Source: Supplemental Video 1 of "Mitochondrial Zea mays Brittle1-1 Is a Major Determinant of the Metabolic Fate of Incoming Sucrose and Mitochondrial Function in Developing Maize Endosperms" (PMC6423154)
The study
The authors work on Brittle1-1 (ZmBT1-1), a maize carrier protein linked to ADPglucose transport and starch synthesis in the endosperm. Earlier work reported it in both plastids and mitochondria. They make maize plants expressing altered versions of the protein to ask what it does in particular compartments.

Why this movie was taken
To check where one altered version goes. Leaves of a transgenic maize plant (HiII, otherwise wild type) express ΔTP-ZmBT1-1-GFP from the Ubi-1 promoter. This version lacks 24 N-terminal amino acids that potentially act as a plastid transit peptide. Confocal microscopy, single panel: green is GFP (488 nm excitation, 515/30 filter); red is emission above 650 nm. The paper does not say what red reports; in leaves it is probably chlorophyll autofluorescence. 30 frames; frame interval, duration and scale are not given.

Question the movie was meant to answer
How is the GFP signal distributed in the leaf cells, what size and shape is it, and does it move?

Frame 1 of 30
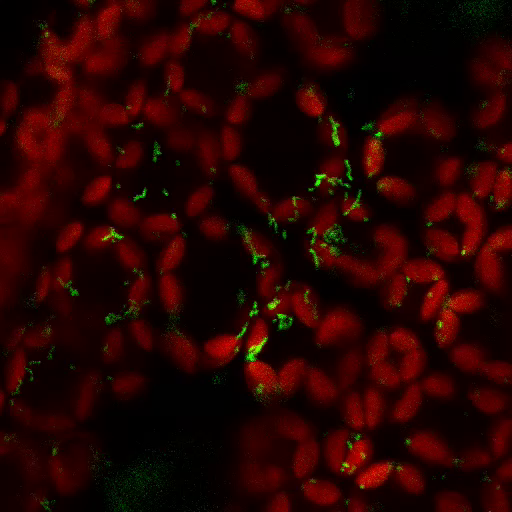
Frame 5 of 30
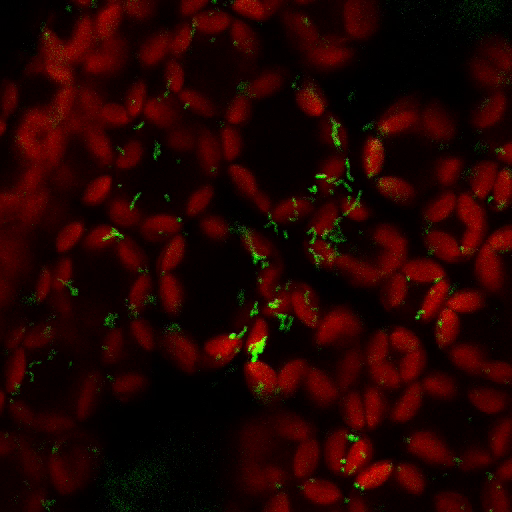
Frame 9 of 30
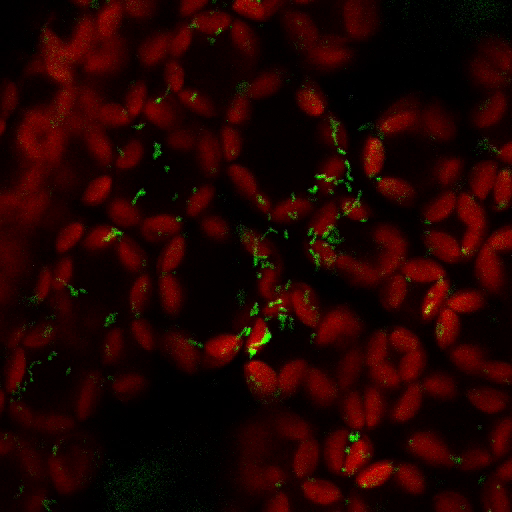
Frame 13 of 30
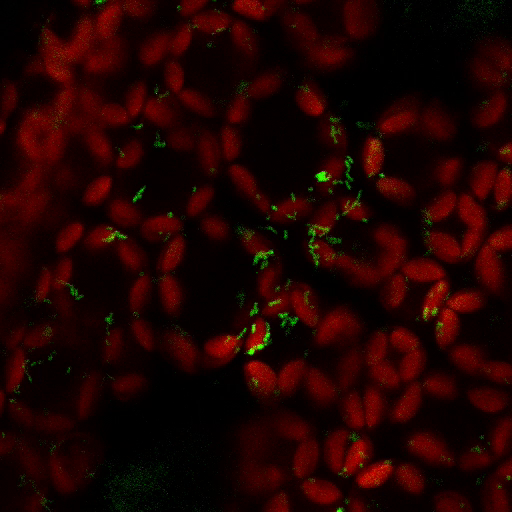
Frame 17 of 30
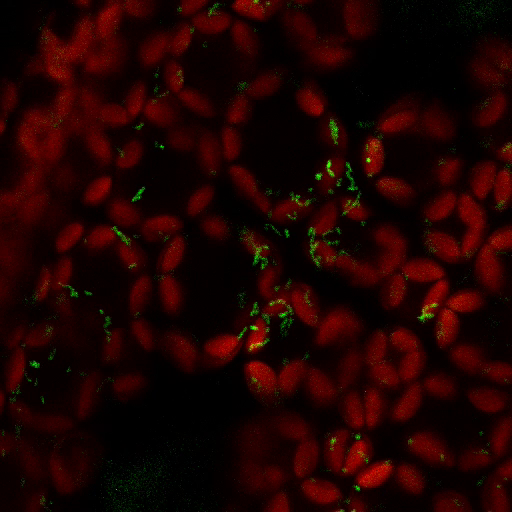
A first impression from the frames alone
Labelled organelles stay on one side of individual cells while chloroplasts line the whole periphery. Seen: in the upper vacuolate cell, nearly all GFP bodies lie along the wall facing the central junction, and the opposite wall has sharply visible chloroplasts with almost no labelled bodies in any frame. The cell below is similar, with many bodies on its junction side and few along its far row of chloroplasts. Because this is a difference within one cell, unequal transgene expression between cells cannot easily explain it. Inference: mitochondria may be held near cell-cell contacts or on one side of the cell, independently of chloroplasts. Tilt of the optical section through the cytoplasmic layer is the main alternative.

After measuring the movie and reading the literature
Mitochondria look one-sided in one leaf slice
In one optical slice of a living maize leaf, the bright labelled bodies (probably mitochondria) of two cells sit almost entirely on one side while chloroplasts ring the whole cell, but so few separate clumps are involved that chance could give this, and one slice cannot show whether the cells are truly lopsided.

The first reader saw GFP bodies (mitochondria, by the authors' comparison with a marker) gathered on the junction-facing side of two vacuole-filled cells, while chloroplasts ring the whole cell. For bright bodies this is correct in 2 of 2 cells: 97% and 99% of above-threshold GFP lies in one half, with chlorophyll nearly even (resultants 0.78 and 0.76 against 0.04 and 0.09), throughout the movie. Drift and bleaching do not explain it, nor do neighbours' bodies near the outline.

The claim that the other wall is almost empty is too strong. Lowering the threshold brings the one-sided share to 76-79%, partly through bleed-through, and faint bodies, about a quarter as bright, show on the far walls. Whether they are out of plane or simply dim is untested; their width did not tell.

The deciding test, a z-stack, does not exist. The test that could be run was chance. Scattering each cell's clumps at random gives p=0.04-0.05 if every piece is independent, but 0.13-0.42 when neighbouring pieces count as one clump, and these two cells were picked because they looked one-sided. Clumps persist near the junction (overlap 0.32 after 15 frames), so thirty frames are close to one look per cell. In Video 2, 0 of 4 cells are one-sided, though they are smaller and may be cut differently; Video 3 is not testable. Within Video 1, 7 of 9 cells have high resultants, which speaks for a real effect, but none beats chance after merging.

Holding at cell contacts is not supported. The GFP-poor sides face at least as much neighbouring chlorophyll, one empty wall lies against a neighbour, and cells do not point to a common centre beyond chance (p=0.09 for five chosen cells, 0.42 for nine). Tilt, the first reader's main alternative, is not shown either: chloroplast edges are equally sharp on both sides, and the red layer is only slightly thicker on the rich side in the upper cell and equal in the lower.

I therefore read this as sampling: few persistent clumps in one thin slice. I file it as an artefact of that sampling, not of the imaging. True lopsidedness remains possible.

The paper reports only marker-like distribution and motility, and no opened supplement or figure shows sidedness. The nearest known case is vein-facing mitochondria in grass bundle sheath; nothing firm is left as new.

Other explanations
(1) True one-sided placement in 3D, about 22%. For: large sustained effect in 2 cells, even chloroplasts, no sharpness difference, 7 of 9 cells with high resultants. Against: chance not excluded, faint bodies opposite, 0 of 4 cells in Video 2.
(2) Holding at cell-cell contacts, about 4%. Against: outside-wall chlorophyll, a proxy for neighbours, is not higher on the rich side (upper 0.40 rich vs 0.49 poor; lower 0.44 vs 0.65); sector correlations -0.04 and -0.12; the upper cell's empty left wall lies against a neighbour's chloroplasts; shared-centre test p=0.09 for five cells chosen after viewing, 0.42 for nine.
(3) Neighbours' bodies counted in the wrong cell, about 4% as the whole cause: some lie in the dark gap, but the inward band keeps the result.
(4) Section tilt alone is included under sampling in the main account; its two proxies do not support it clearly.
Excluded for bright bodies: drift, bleaching, bleed-through. Unequal expression between cells cannot make a within-cell difference.

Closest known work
Nearest opened: PMC4867898 (passages): grass bundle-sheath mitochondria sit at the inner, vein-facing pole (almost exclusively in H. aturensis; 65-69% in two C3 grasses), in some species with chloroplasts round the periphery. Same kind: within-cell polarity of mitochondria. Differs: bundle sheath, other grasses, quantified. Left as new: only a possible equivalent in maize mesophyll, which this movie does not establish; the cell type itself is inferred.
PMC7935954 (passages): Arabidopsis mesophyll mitochondria wiggle beside chloroplasts or move on actin; explains local persistence, not sidedness.
PMC5387037 (passages): cites C3 grass mesophyll mitochondria lying mostly on the vacuole side of chloroplasts; radial, not one-sided.
PMC10400148 (passages): maize leaf model assumes uniform mitochondria because they were not resolved; chloroplasts can move towards bundle sheath.
PMC9802074 (passages): whole-cell 3D EM in Arabidopsis, heterogeneous organelles restricted by chloroplasts and vacuole.
PMC10095797 (abstract only): polar mitochondria in the Arabidopsis zygote.

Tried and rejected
Chance clumping test: p=0.038 and 0.049 unmerged; 0.13-0.42 merged. Of the other seven main cells, two fall below 0.05 unmerged (0.019, 0.002), none when merged; one has no clump at this threshold unmerged. Contact proxy: no relation. Tilt by edge sharpness: no difference. Tilt by red layer thickness: slight in the upper cell, none in the lower, mixed elsewhere. Shared-centre test: p=0.09 and 0.42. Body width as a defocus test: uninformative. Peak tracking of far-wall bodies jumps between bodies, so their movement is a visual reading. Resultants in frames 1-3 differ from the whole-movie values in some cells, e.g. small cell 0.49 vs 0.63 and r425 0.20 vs 0.59, so the '7 of 9' count is soft. Searches found no maize mesophyll report of one-sided mitochondria; they match titles and abstracts only.

